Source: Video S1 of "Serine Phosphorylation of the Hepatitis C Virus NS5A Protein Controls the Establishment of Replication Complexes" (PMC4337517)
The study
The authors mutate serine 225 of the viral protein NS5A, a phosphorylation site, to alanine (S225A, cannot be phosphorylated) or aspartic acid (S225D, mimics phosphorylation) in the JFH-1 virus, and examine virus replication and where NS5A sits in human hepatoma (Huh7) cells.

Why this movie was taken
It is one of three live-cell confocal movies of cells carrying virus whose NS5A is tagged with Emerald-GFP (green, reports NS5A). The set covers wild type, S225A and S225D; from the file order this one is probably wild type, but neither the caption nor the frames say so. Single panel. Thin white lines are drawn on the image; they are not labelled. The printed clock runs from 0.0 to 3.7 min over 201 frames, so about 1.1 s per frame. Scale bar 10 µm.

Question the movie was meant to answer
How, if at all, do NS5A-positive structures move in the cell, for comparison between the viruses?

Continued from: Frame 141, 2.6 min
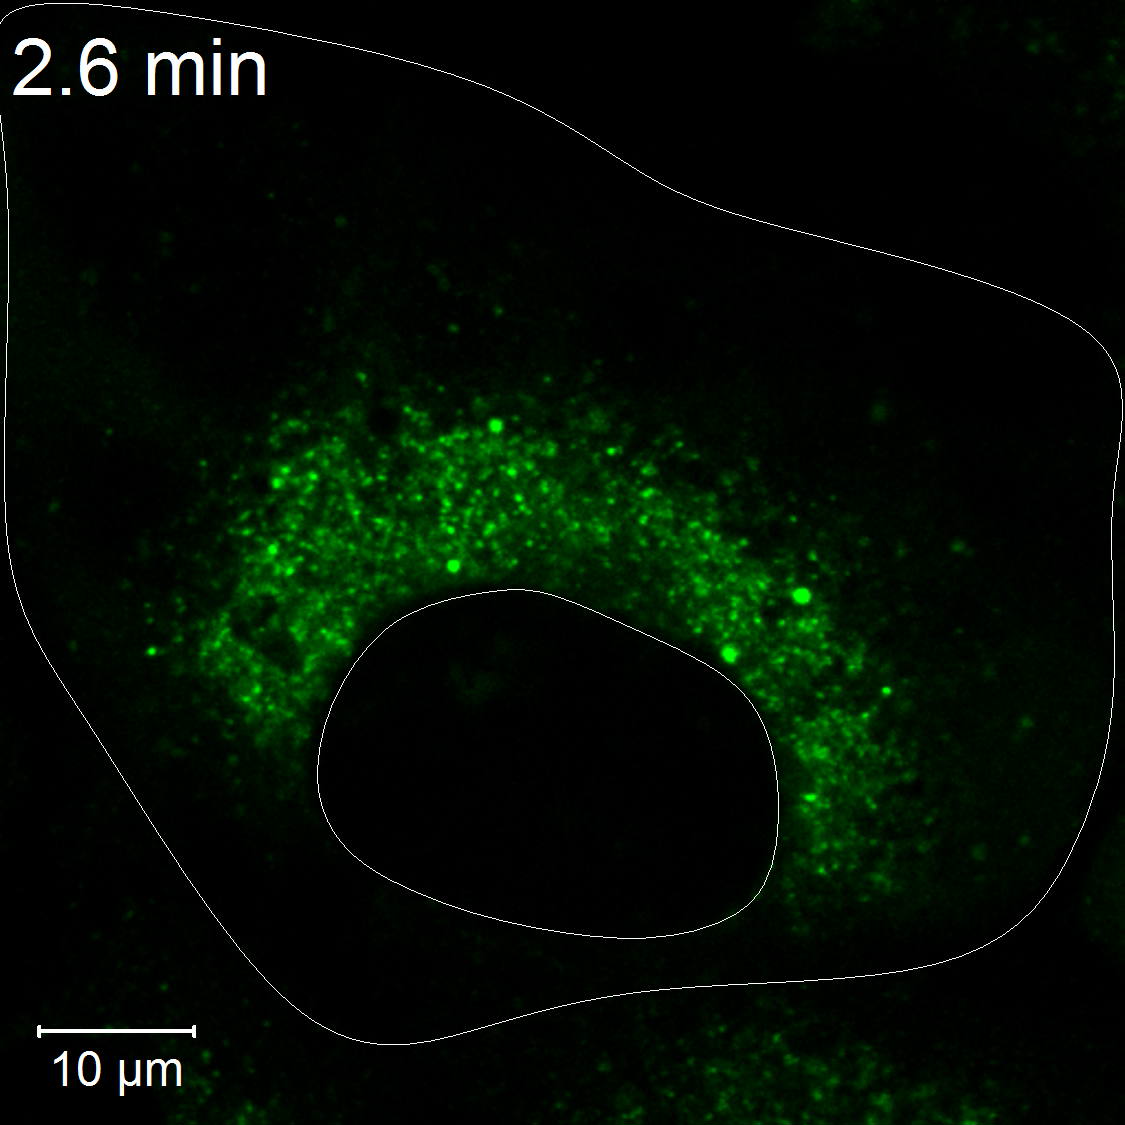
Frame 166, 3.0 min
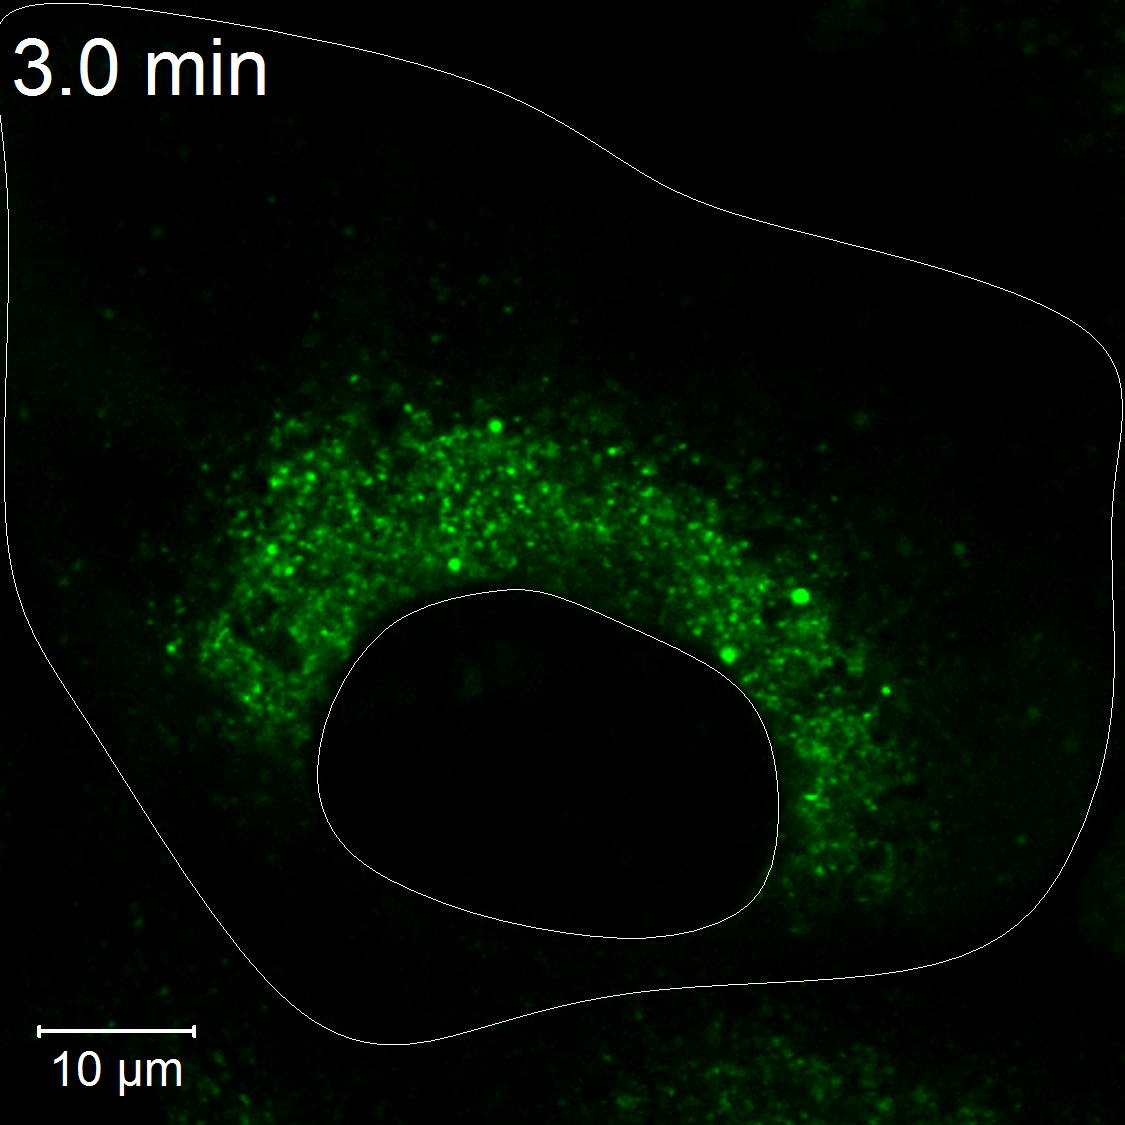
The cell now moves one NS5A body outward in a long run, the reverse of the earlier inward trip. A dim body near the margin, on the side of the crescent's mobile punctum, comes into the focal slice about two thirds of the way through this half minute. In the remaining 15 s it runs some 4.4 µm, ending nearly 4 µm farther from the nucleus. At about 0.3 µm/s along a gently bending path, this fits kinesin-driven transport better than jostling, though no motor or track is labelled.

The mobile punctum off the crescent's end slips sideways by about half a micrometre, recovers, then creeps back toward the crescent in small steps, finishing about 1.3 µm farther in. This matches its earlier inward creep in rate (about 0.05 µm/s), and fits a structure attached to shifting ER or held between opposing motors.

A similarly small, bright punctum on the crescent's opposite flank hardly moves. Small size alone therefore does not make NS5A mobile; local attachment probably matters more. The four large bodies are almost as still.

Beyond that flank, the dim body that went outward returns by about 1 µm, while the body that had travelled in from the margin region hovers where it stopped. Neighbours with such different behaviour again argue against one shared flow.

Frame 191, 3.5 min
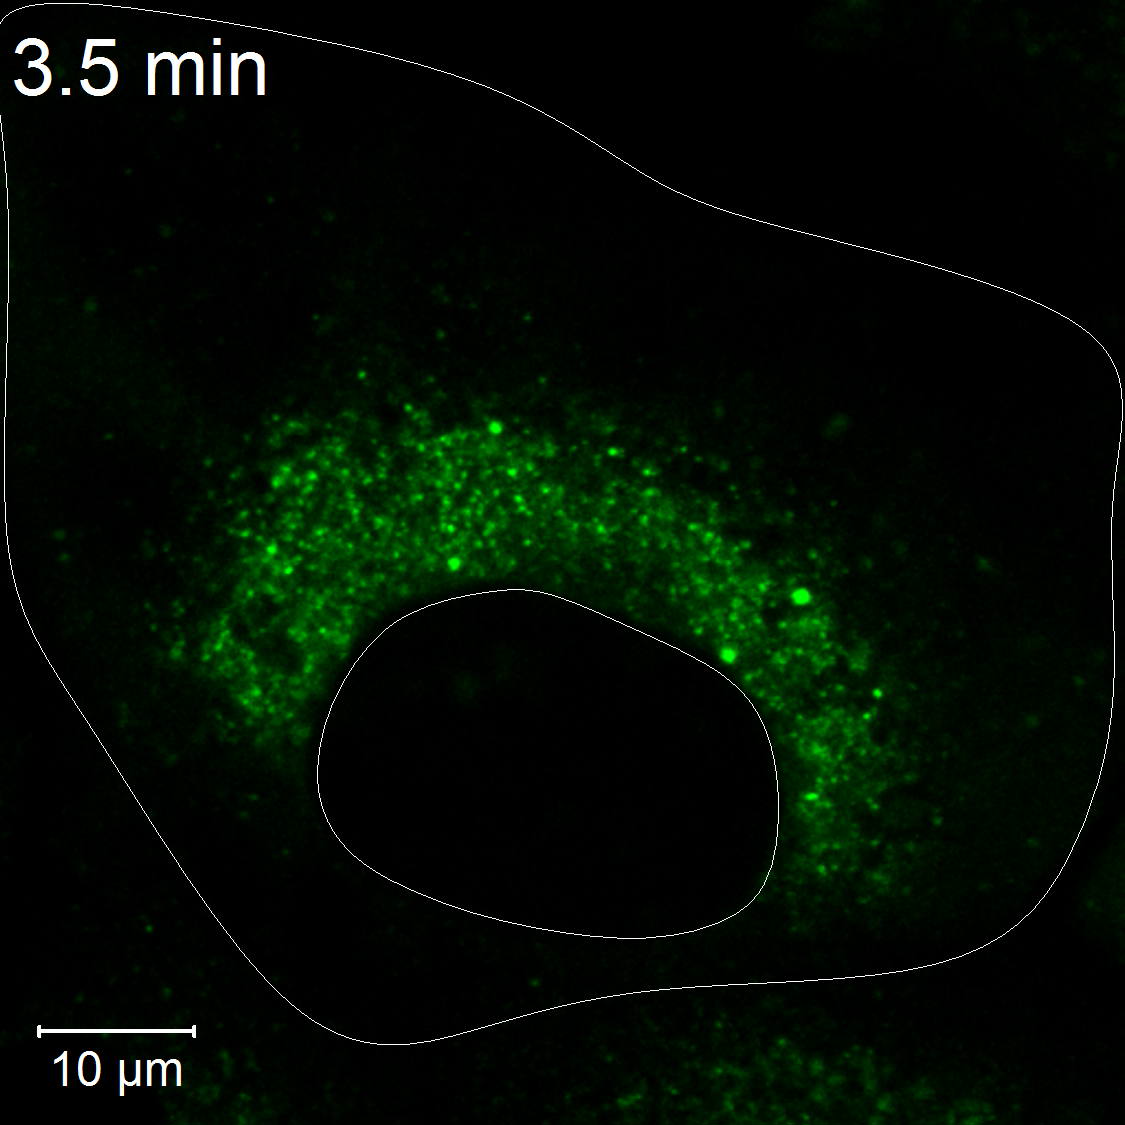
The infected cell still combines a fixed perinuclear NS5A pool with small, independent movements outside it. Near the margin, the outward-running dim body goes about 2 µm farther, almost to the drawn cell edge, then turns, moves about 2 µm back within 2 to 3 s, hovers and disappears, probably out of the focal slice. A quick reversal fits bidirectional motor transport, and nothing shows that it left the cell.

The bright puncta beyond the crescent's two flanks behave differently. The one that had been still creeps about 0.6 µm toward the crescent, mostly in the second half of this half minute. The long-followed mobile one stays within about 0.3 µm of its place at the crescent's edge and then dims within some 10 s, too fast for bleaching; it has probably left the slice, though loss of its NS5A cannot be excluded.

Elsewhere in the outer cytoplasm, two neighbouring dim bodies shift about 1.5 to 1.8 µm in nearly opposite directions. One is the body that earlier ran inward, now heading back out. A small punctum outside the crescent's arch barely drifts, then moves about 1 µm in roughly the last 10 s.

The four large bodies stay within about 0.1 µm, and the crescent keeps its outline and NS5A-poor spaces. Retention dominates, with runs both inward and outward at the periphery.

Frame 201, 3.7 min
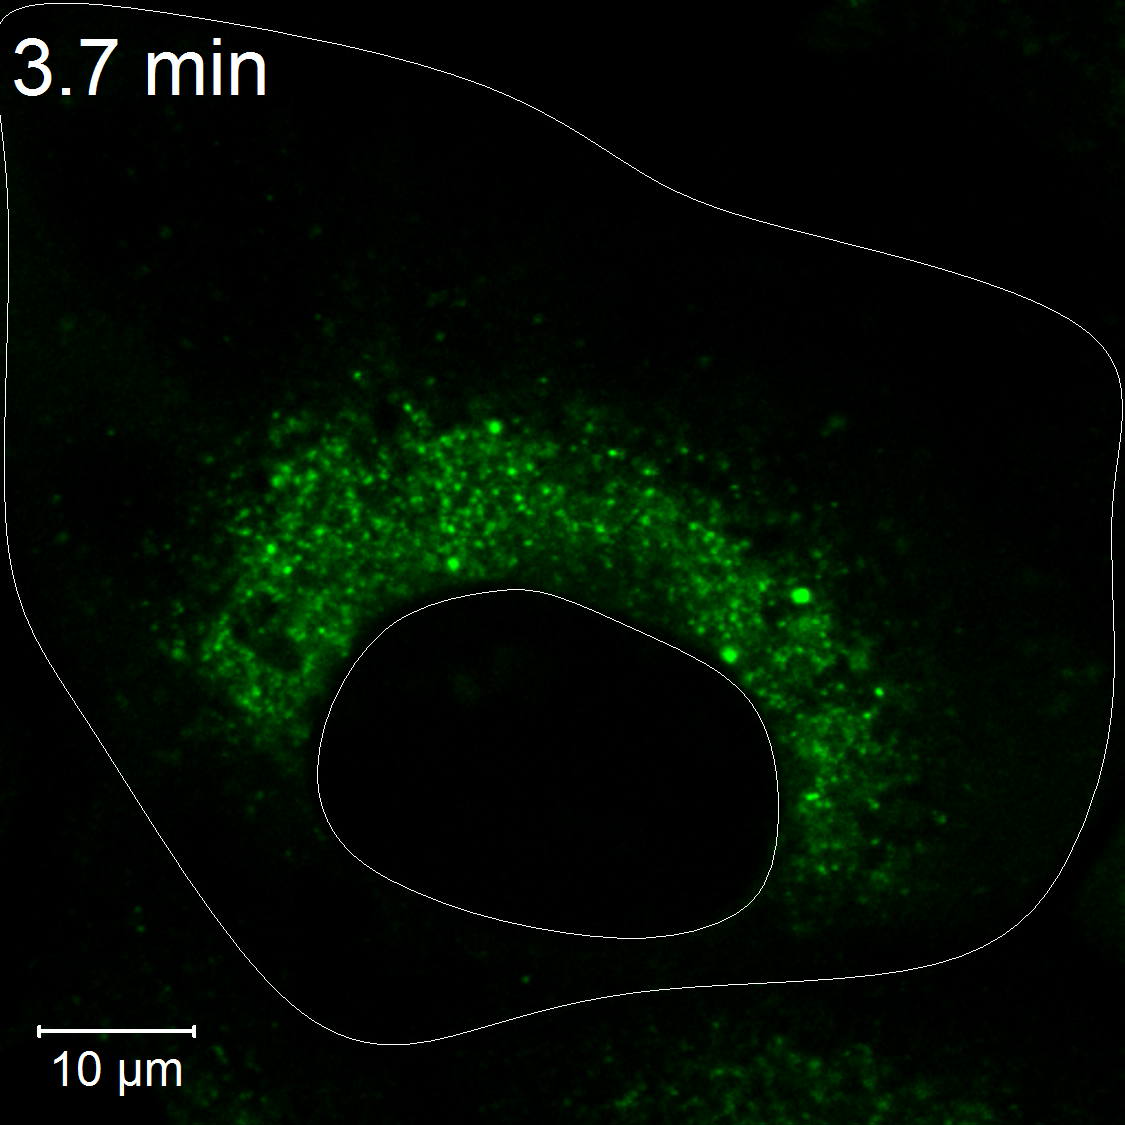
The cell ends the movie with most NS5A held near the nucleus and a sparse outer population still moving. Over these last 10 s or so, the four large bodies stay within about 0.1 µm, and the crescent keeps its outline and NS5A-poor spaces. A bright punctum just off the crescent's flank also hardly moves.

Outside the crescent's arch, one small punctum sits still, shifts about 0.6 µm along the arch within 2 to 3 s, and stops again. Such a pause and step fits brief motor transport, but a slipping ER tubule could produce it too. The dim body that earlier ran inward continues outward by over a micrometre and blurs away, more likely by leaving the focal slice than by losing NS5A. At the crescent's other end, a punctum brightens again where the long-followed one dimmed, which also points to the slice.

Over 3.7 min, then, this cell shows retention of most NS5A, many short and often reversing movements, and a few peripheral runs of several micrometres in either direction. No bulk export is seen. Tethering to ER-derived membranes remains the likeliest cause of retention, but is not shown directly. What serine 225 contributes can only come from comparison with the mutants.

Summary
The infected cell keeps most of its NS5A in a perinuclear pool of fine puncta, probably on ER-derived membranes where NS5A serves replication and assembly. This crescent keeps its outline from 0.0 to 3.7 min. Four roughly 1 µm bodies barely move; over the whole movie they shift together by only 0.3 to 0.5 µm, which the crescent shares, so it is probably slight drift of the cell or stage. Signal in the crescent falls by about a third without a change of shape, probably mostly bleaching.

Sparse NS5A structures outside the crescent are looser. A punctum off the crescent's end runs in by about 3.5 µm in the first 11 s, hops outward and recoils before 1.2 min, makes runs with reversals by 1.6 min, then mostly creeps inward at about 0.05 µm/s, ending about 3 µm closer to the crescent than at 0.7 min. A dim body near the margin beyond the other flank travels about 7.5 µm between 1.8 and 2.5 min, ending nearly 4 µm closer to the crescent, and later turns back outward. Another, near the opposite margin, runs outward about 6 µm between 2.8 and 3.2 min and then reverses. These runs suit microtubule motors; the creeping suits carriage by ER or cytoplasm. Tethering, motors and ER movement are all inferred, since only NS5A is labelled.

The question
The movie partly answers the question. NS5A structures do move, but only a minority travel visibly: about 4% of the puncta that could be followed shift more than half a micrometre in 10 s. The frames at 0.0, 0.7, 2.1, 3.0 and 3.7 min show the fixed crescent and large bodies. Fast runs, from about 0.3 to over 0.5 µm/s, occur at 0.0 to 0.1, about 0.8, 1.4 to 1.6, about 1.8 and 2.8 to 3.2 min. Runs go both inward and outward, and no bulk export is seen.

The movie cannot show what drives the movement, because microtubules, motors and ER are unlabelled and structures can leave the thin focal slice. It also cannot show what serine 225 does. The two companion movies give similar moving fractions (about 6% and 3%), but they are one cell each and their viruses are not labelled. The second shows sparser, coarser NS5A near the nucleus. In later work with fixed cells, S225A NS5A was more perinuclear and condensed into larger puncta (PMC11926191), so that file may be S225A; this is a guess.

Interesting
First, the longest trips are made by dim bodies far from the crescent, in both directions, with pauses and turns. They may be a different class of NS5A carrier from the perinuclear puncta; other work links microtubules to NS5A traffic toward lipid droplets and the plasma membrane (PMC4048239). The runs are clear frame by frame, the carrier's identity is not. Volumetric tracking with nocodazole, motor inhibition, and lipid-droplet and endosome markers would separate these.

Second, round NS5A-poor spaces persist in the crescent, one beside the brightest large body. They could be lipid droplets, making that body a possible assembly site, or simply vacuoles. Their persistence is clear; their identity is not. Lipid dye, core staining and correlative electron microscopy would tell.

Third, NS5A fills one side of the nucleus and is scarce on the other. The pool may follow ER or centrosome position. The asymmetry is clear in this slice, its cause a guess; ER and centrosome markers in many cells would test it.

